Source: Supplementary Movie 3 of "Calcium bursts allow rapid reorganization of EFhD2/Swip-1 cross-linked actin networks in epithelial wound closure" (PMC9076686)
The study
The authors ask how Swip-1, an actin-binding protein with two calcium-binding EF-hand motifs, acts on the actin cytoskeleton. They use Drosophila macrophages, wound closure in the pupal epidermis, a mouse melanoma cell line and purified proteins.

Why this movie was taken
It is part of testing whether calcium binding by Swip-1 matters in macrophages. The macrophages express Swip-1-D82A/D118A-eGFP, in which one conserved aspartate in each EF-hand is changed to alanine, a change reported to abolish calcium binding. They are filmed inside a living animal at about 4 h after puparium formation. The movie legend says wild-type pupa; the matching figure legend says swip-1 mutant macrophages re-expressing this protein, so the background genotype is unsure. Single panel, greyscale: brightness is the eGFP-tagged mutant protein. Tracheae (air tubes) may be in the field but are not labelled. Spinning disk microscopy, one image every 20 s, with the clock running from 0 to 1780 s. Scale bar 10 µm.

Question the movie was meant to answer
Where is the mutant protein within the macrophages, and how do these cells look, move and behave towards one another over time?

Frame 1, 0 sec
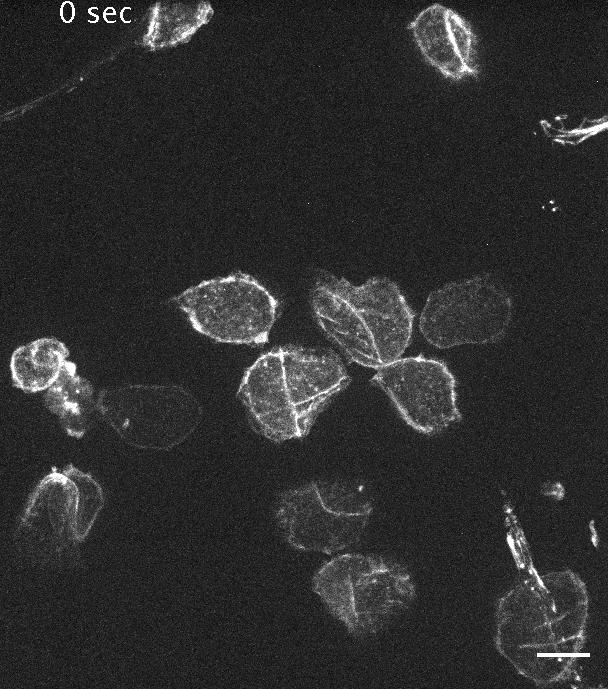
These are Drosophila macrophages (haemocytes) inside a living prepupa, innate immune cells that crawl through the body cavity, engulf debris and migrate to wounds. They move by pushing out lamellipodia, thin sheets driven by Arp2/3-branched actin. Swip-1 cross-links actin filaments, stably without calcium and only transiently once calcium occupies its EF-hands [PMC10070769]. Here each EF-hand has lost a key aspartate, so the movie asks whether a protein that cannot bind calcium still reaches the right part of the cell, and whether cells carrying it spread, move and respond to neighbours normally.

At the start, the mutant protein outlines the periphery of most cells, with weaker, finely speckled signal inside, so it can reach the cortex. That does not show normal placement in lamellipodia: in the companion movie of unmutated Swip-1, the protein also fills the cell body and broad protruding sheets. Several cells carry the mutant in sharp lines crossing the cell body, probably folded or ruffled membrane, actin bundles or borders between overlapping cells; one frame cannot separate these. Most cells are spread and about 15–20 µm across, some with pointed corners, and a central group lies close together or touching. Much dimmer neighbours probably express less protein or lie partly out of focus. A rounded cell beside a blebby cluster may be handling debris or dying. Motility cannot be judged yet.

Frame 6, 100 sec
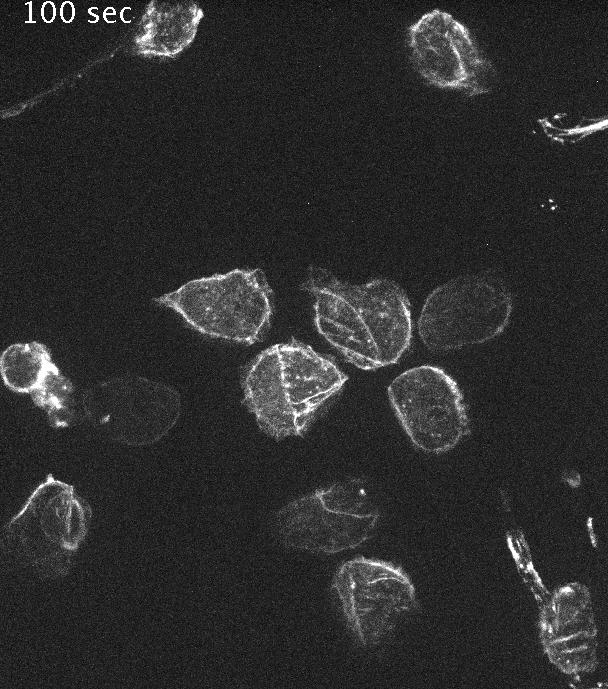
The macrophages are reshaping within tens of seconds, so cells carrying the calcium-blind protein remain dynamic. The cell at the lower edge of the central group withdraws its pointed corner from its two-lobed neighbour by about 40 s. It then rounds up and shifts a few micrometres away, with a smooth rim on the side it left and an irregular, protein-rich edge on the far side. The lowest pair also parts. This resembles contact repulsion known from embryonic haemocytes, but simple loss of adhesion would look similar.

The cell beside the elongated bright structure, possibly a trachea-associated cell, shrinks sharply in projected area, mainly after 40 s. The denser lines across it suggest membrane and cortex folding as it retracts, probably by actomyosin contraction, though tilting could contribute. Elsewhere, one cell lengthens its tip by about 3 µm. The protein stays at rims throughout; lines across two central cells persist for 100 s, arguing against brief ruffles.

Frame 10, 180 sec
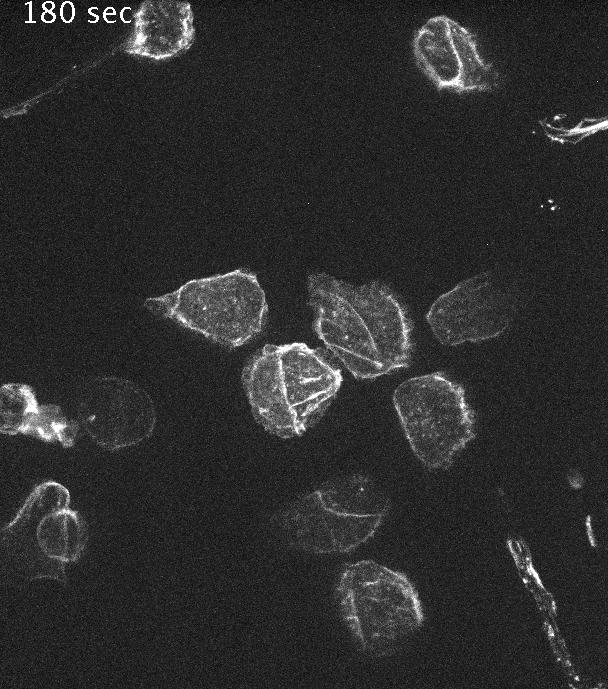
Several macrophages are polarising and spreading again, so protrusion recovers quickly after the earlier retraction in cells carrying the calcium-blind protein. The cell that left the central group's lower edge keeps a smooth rear while its ragged, protein-rich far side advances about 2–3 µm, and the gap widens. This fits repulsion followed by repolarisation better than passive loss of adhesion, though it is a single case.

The two-lobed cell and its lower neighbour do the opposite: the narrow space between them closes from about 120 s until their margins lie side by side, so a new contact is probably forming, although overlap could look the same. The two-lobed cell also gains faint fringes, and the pointed cell opens its tip into a small, dim lamella beyond a brighter line at its base. Some bright lines may therefore be actin arcs or former edges left behind by new protrusion.

The trachea-adjacent cell fades, then disappears by 180 s, so its earlier shrinkage was probably partly departure from the focal plane rather than contraction alone. The blebby cluster drops several micrometres, blurring before resharpening, more like drifting or tumbling than crawling. The dim cell beside it retracts its far edge and rounds up; engulfment is not shown.

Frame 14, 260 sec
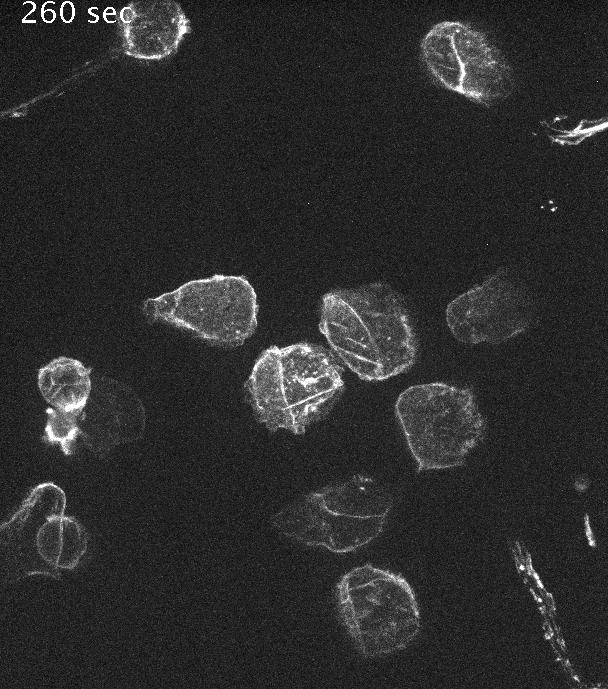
Tethered and crawling macrophages now show two kinds of movement. The rounded cell swings about a quarter turn within 40 s around its blebby partner, which barely moves beside the dim cell, then both nearly stop. They probably form one adhesive unit pushed by haemolymph. A blurred round cell crosses nearby at 220–240 s and is gone by 260 s, supporting local flow. The dim cell fades without visible uptake.

Crawling cells keep polarising while carrying the calcium-blind protein. The dim cell right of the group pulls its smooth rear about 3–4 µm away, and the repelled cell fans out its ragged front. The upper right cell broadens its tapered end into a faint lamella, while the curved line at its base persists, as expected of an actin arc or former edge. Meanwhile the two-lobed cell withdraws its corner fringe and rounds up, its interior lines becoming clearer. The mutant protein stays on both smooth rears and ragged fronts, so it marks cortex as well as protrusions.

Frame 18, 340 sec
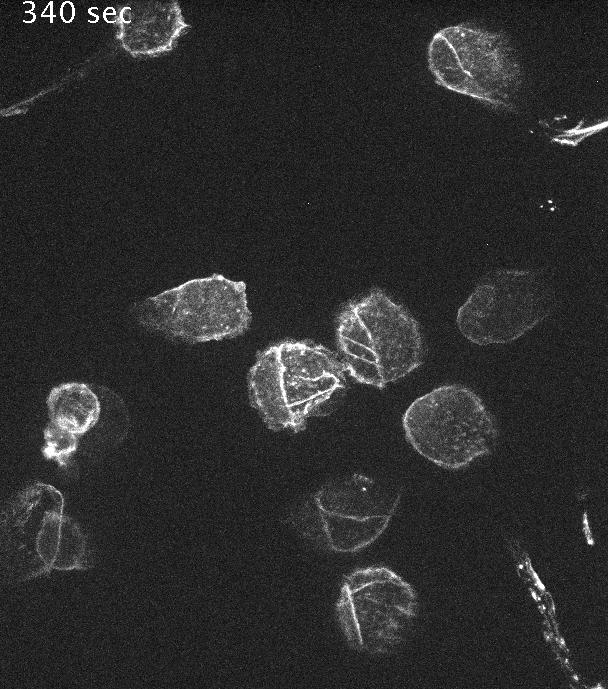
Macrophages carrying the calcium-blind protein now turn polarised protrusion into slow movement. The repelled cell drops its trailing corner, mostly by 280 s, leaving a smooth rounded rear while its ragged front gains about 2 µm; this looks like adhesion release followed by cortical tension rounding the rear. The pointed cell widens its dim tip lamella and draws in its opposite edge by 1–2 µm.

In that cell the line at the lamella's base breaks up and largely fades, and the upper right cell's curved line loses its lower half as its lamella spreads. These lines are therefore not permanent; flattening folds or dismantling actin arcs could both explain this. Lines in the central pair persist, so the lines may not all be the same structure.

The right-hand cell of the central pair withdraws its flank by about 3 µm but keeps a narrow contact with its neighbour, so separation is incomplete. The rounded cell and its blebby partner shift together across the shrinking dim cell; uptake remains unproven.

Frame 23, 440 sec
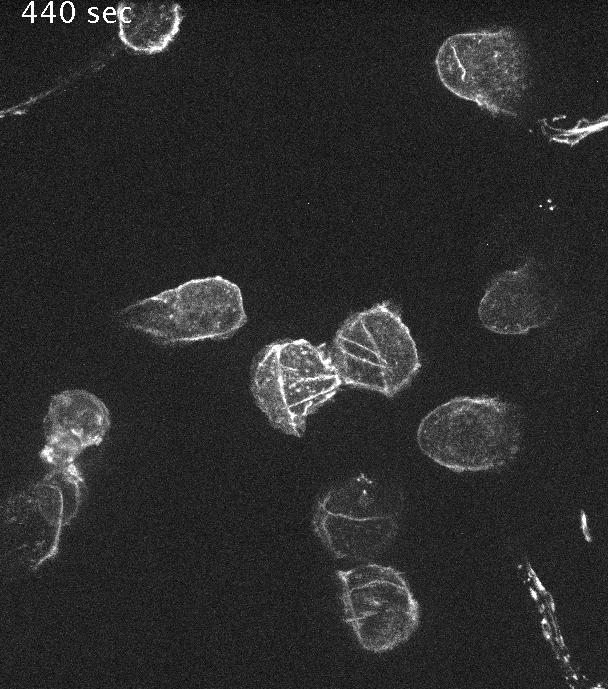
Polarised macrophages keep crawling while carrying the calcium-blind protein. The repelled cell becomes oval, its smooth rear following its diffuse front by about 3 µm as the front gains slightly more, so it now moves as a whole rather than only reshaping. The pointed cell extends and sharpens its dim lamella.

The central pair has not separated: the right-hand cell shifts a few micrometres yet keeps its contact, onto which bright lines in its neighbour now converge. Tension pulling actin bundles or folds toward a shared adhesion could explain this; colliding embryonic haemocytes build an actin fibre across such an adhesion [PMC4398973]. In the lowest cell, the long straight line breaks up after 380 s while a pointed corner forms, so even long-lived lines can be remodelled.

The rounded cell broadens and gains nested arcs as the dim disc beside it disappears; spreading, rotation or uptake remain possible. Its blebby partner meets the lower pair by 400 s, and their protein-rich junction thickens, probably by adhesion, though overlap could contribute. So encounters here do not always end in prompt repulsion.

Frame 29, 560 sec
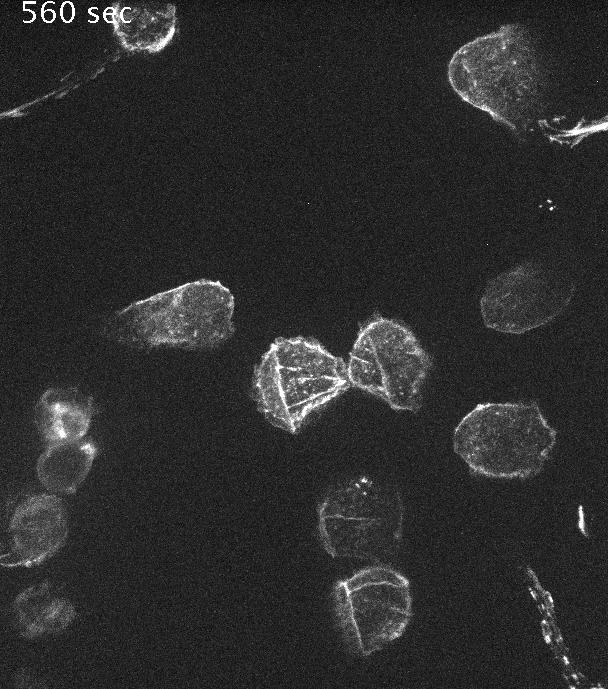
The repelled macrophage now migrates steadily while carrying the calcium-blind protein. Its rear and front both advance about 7 µm, faster after about 480 s, so retraction and protrusion are well coupled. It ends more angular, with the mutant protein around most of its rim. The upper right and pointed cells pull their rears in by about 3 µm behind diffuse fronts, and the former's curved line disappears by 560 s.

The right-hand cell of the central pair pulls away too, with a ragged far edge, and its contact narrows to a point. Its neighbour is drawn into a taper there while its lines keep converging, strengthening the case for tension across a shared adhesion. In the lowest cell, a long straight line reforms by about 500 s beside a dim lamella, so these structures can reassemble within a minute, whether folds or bundles.

At the blebby cluster, overlapping contours resolve into separate rounded bodies as the lowest cell rounds up and the upper one fades. Overlap therefore explains much of the earlier thick junction, and engulfment looks less likely.

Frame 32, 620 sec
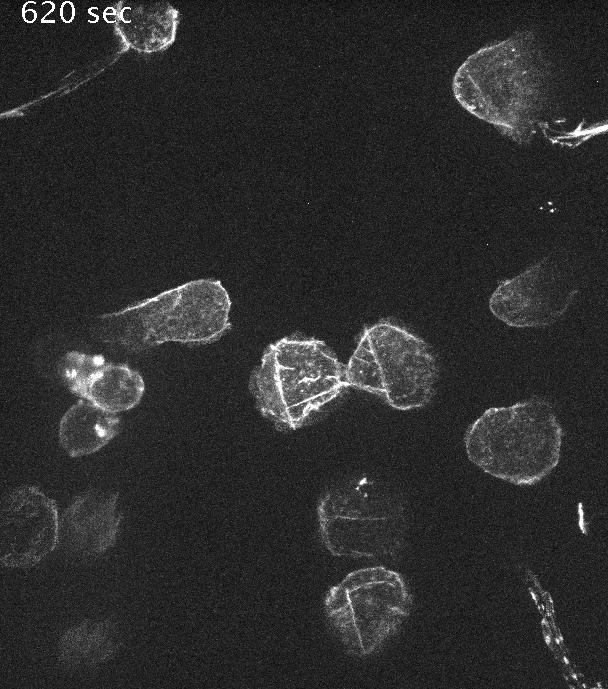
The central pair stays tethered while its tension seems to redistribute. The right-hand cell shifts about 2 µm farther away and now tapers toward the shared contact, with straight edges and internal lines leading to it. Its neighbour bulges around the neck and loses its taper as its middle lines break into short, crooked pieces by 620 s. Slackening of those actin bundles or membrane folds would fit, although the outer lines persist.

The repelled cell slows and rounds up: its rear advances about 2 µm, its front less, and its notched edge fills in by 600 s. The pointed cell instead stretches its lamella and narrows, while the dim cell's rear keeps retracting.

The blebby cluster blurs, then moves several micrometres as a unit toward the pointed cell, as loosely attached cells carried by haemolymph would. A ring that seemed inside the blebby body now probably lies beside it, again favouring overlap over uptake.

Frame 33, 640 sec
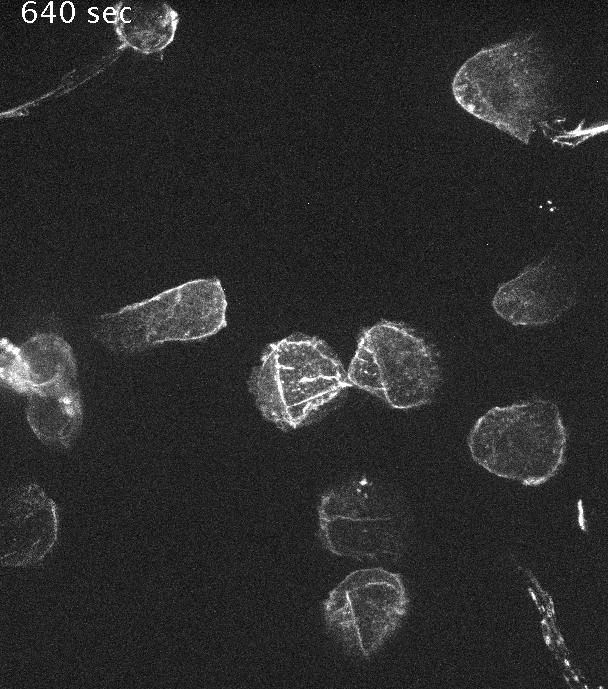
Haemolymph flow probably sweeps loosely held cells along while spread macrophages stay anchored. The blebby cluster blurs and jumps roughly 7–14 µm in 20 s, much faster than the crawling seen here. Its upper bodies travel farther than the lower one, so it swings as it moves yet stays together. Two faint, blurred cells below it vanish, while the spread cell beside them keeps its position. This also means the cluster's earlier approach to the pointed cell was not directed migration.

The central pair's neck thins to a point. The right-hand cell's taper rounds and its main internal line shifts and bends, as if slackening, while in its neighbour the broken middle lines realign into a longer strand aimed at the contact. Last note's slackening in that neighbour was therefore brief, and the contact probably still bears load.

The pointed cell's rear flattens between two corners, probably adhesions resisting retraction. The repelled and dim cells creep about 1 µm, with the calcium-blind protein still on their rims.

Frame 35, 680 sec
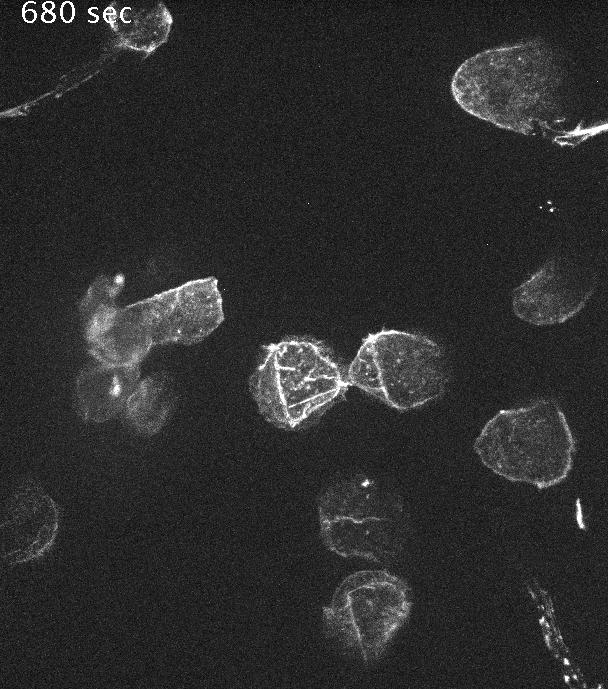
Haemolymph flow probably keeps shuffling the loosely held cells while spread macrophages stay attached. By 660 s, two faint, rounded cells carrying bright spots appear at the pointed cell's tip; by 680 s, several blurred bodies overlie its lamella. I cannot match each body across these 20 s jumps, so it is uncertain whether the original blebby cluster moved there or was partly replaced. The pointed cell neither recoils nor is displaced, and overlap does not show contact or uptake.

The central pair still seems to bear load. The right-hand cell's taper regains straight edges, and its main internal line straightens again as its far side shifts about 1 µm away, so last note's slackening was brief. In the cell below them, the cross-line turns wavy, as a slackened fold or bundle would.

While carrying the calcium-blind protein, the dim cell still pulls its rear forward about 4 µm, faster than before. The repelled cell creeps 1–2 µm, drawing its rear into a point, while the upper right cell retracts its lower corner.

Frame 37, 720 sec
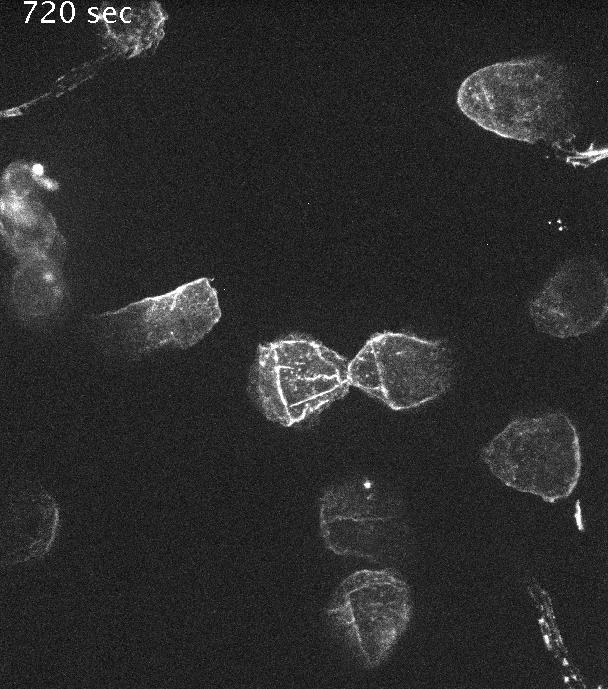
The tissue beneath the right-hand macrophages probably shifts between 700 and 720 s. The upper right, dim and repelled cells move several micrometres in broadly the same direction, as do the small bright dots and the fibrous structure nearby, while the central pair hardly moves. This local deformation, perhaps from body movement, should not be counted as crawling. Only the dim cell's rear shift of about 2 µm before 700 s looks like its own retraction.

The drifting bodies sweep along the pointed cell's lamella and have left it by 720 s, without being held or visibly engulfed. The lamella remains, faint beyond its straight upper margin, so this passing overlap provoked no lasting collapse.

In the central pair, the left-hand cell loses its bulge around the neck and tapers again toward the contact, with a middle strand aligned to it, consistent with restored pulling. The cross-line in the cell below straightens by 700 s, so its waviness was brief. The calcium-blind protein remains at edges and lines throughout.

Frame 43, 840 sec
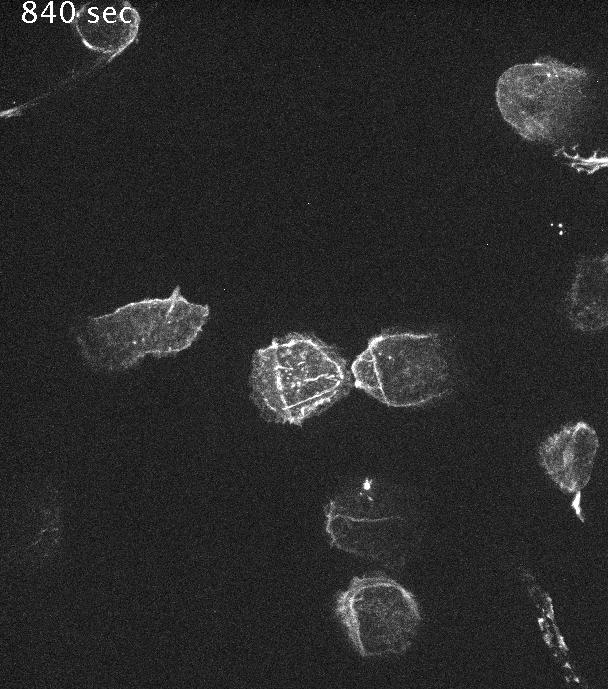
The tissue under the right-hand macrophages rocks rather than shifting once: the dots and fibrous structure spring back by 760 s, then move out again by 4–5 µm at 780–840 s, as repeated body or muscle movement would produce. They end near their 720 s positions, so the upper right and dim cells' net rear advance of about 6–7 µm is mainly crawling. The repelled cell retracts its rear about 10 µm, fastest after 800 s, but gains only about 3 µm in front. It contracts to roughly half its area, develops an internal fold-like line and meets the bright bar.

The central pair's bright neck weakens, and by 840 s the two sharp tips stand 2–3 µm apart. The left-hand cell's new ragged fringe, which spreads around most of its rim, still carries the calcium-blind protein across the space between them, so the cells probably remain in contact through a thin lamella. Both tips blunt without the cell bodies springing apart, so little elastic tension was probably stored there by then.

In the pointed cell, a short internal line becomes a spike as the margin draws inward around it, as a stiff or anchored actin bundle would allow. The lowest cell loses its points and rounds. The drifting bodies separate as they pass, so not all were firmly joined.

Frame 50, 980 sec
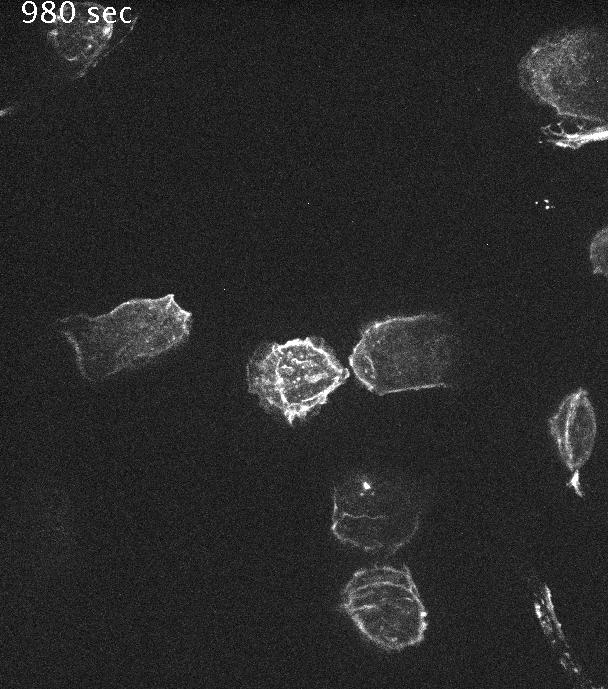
The tissue beneath the right-hand macrophages springs back about 4 µm by 860 s, judged from the dots and fibrous structure, then only trembles by about a micrometre. Against that moving reference, the upper right and dim cells draw their rears forward by 7 µm or more. The former's lower margin pushes against the fibres at 880 s, then straightens alongside them, perhaps as an obstacle or adhesion site. The repelled cell mostly rides with the bar and narrows into a lens folded along its length.

The central pair stays linked: the faint fringe bridging them gives way to a closer meeting of the two sharp tips by about 920–960 s. The left-hand cell's fringe becomes spiky and its inner lines more crooked, suggesting contraction and folding; its partner's straight line shrinks to a small arc as its taper rounds.

The pointed cell translocates about 3 µm. Its rear margin absorbs the spike, while its front sharpens into a concave edge between two corners, probably held by adhesions. The lowest cell exchanges its long line for several parallel arcs, showing that lines carrying the calcium-blind protein still rearrange within minutes.

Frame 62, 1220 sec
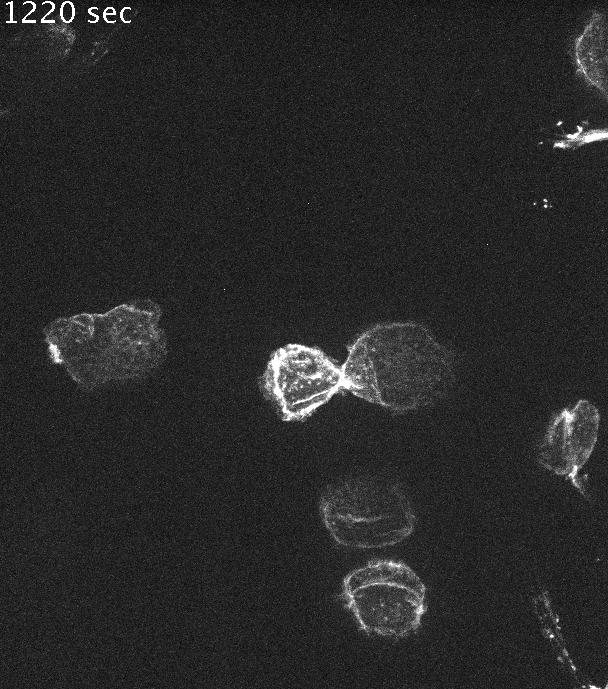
The central pair separates fully for the first time since joining, then re-establishes a strong contact. At 1000–1060 s a dark gap of about 1 µm lies between the left-hand cell's blunt tip and its partner's rounded end; a tether too thin or dim to see cannot be excluded. The left-hand cell closes it with its ragged tip by about 1080–1100 s, and a bright junction forms by 1180 s. It then loses much of its fringe and tapers, with a long straight line running toward the contact, while its partner's rounded end narrows and fine lines fan out from the junction. Adhesion followed by renewed pulling through actin bundles or folds fits best, so contact here leads to no lasting repulsion.

The pointed cell retracts its rear about 4 µm by 1100 s, then stops; mainly afterwards its front advances about 2–3 µm, filling its concave edge. A thick, protein-rich patch forms there, perhaps a ruffle, while the old rear becomes diffuse, possibly losing polarity.

The repelled cell spreads about 5 µm back toward the group, then partly withdraws; unfolding or tilting could contribute. The upper right cell's rear advances about 10 µm past nearly stationary dots, so this is crawling. The lowest cell resolves its arcs into one, with a ragged fringe beyond it.

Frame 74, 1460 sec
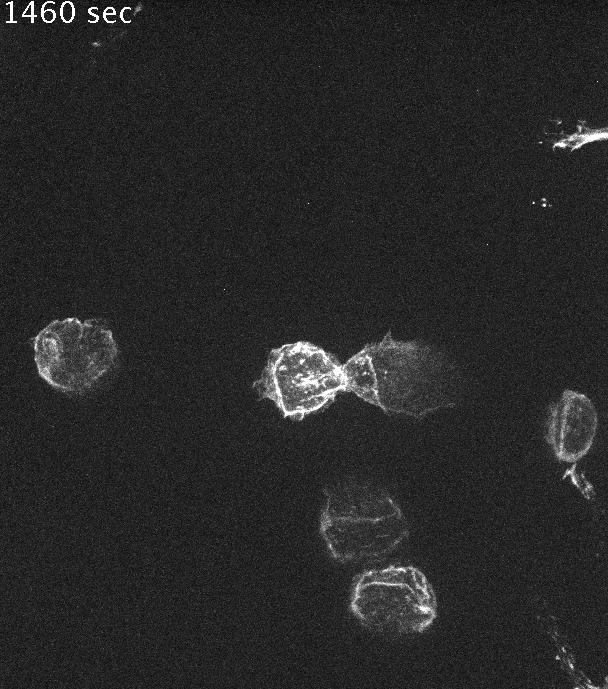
The central pair holds its contact throughout these four minutes, so cells carrying the calcium-blind protein can sustain an adhesion well beyond the two to three minutes of a typical embryonic haemocyte collision [PMC4398973]. The left-hand cell rounds slightly, gathers bright clumps inside and extends a ragged fringe on its far side, while its long line toward the contact shortens. In its partner, a straight line closes off the taper by 1260 s and persists as the once-smooth far side turns into a faint lamella with spikes along its margins. The line looks like an actin arc bounding a protrusion, though a fold is possible.

The pointed cell does not repolarise backward: its diffuse old rear retracts about 8 µm, mostly from 1260 to 1380 s, while its front gains only 2–3 µm. Its protein-rich patch disappears and the cell rounds up, as whole-cell contraction would produce. A small internal loop at 1460 s could be a fold or a vesicle; uptake is not shown.

The repelled cell's inner fold straightens beside a thin fringe, and the upper right cell crawls out of view by about 1360 s.

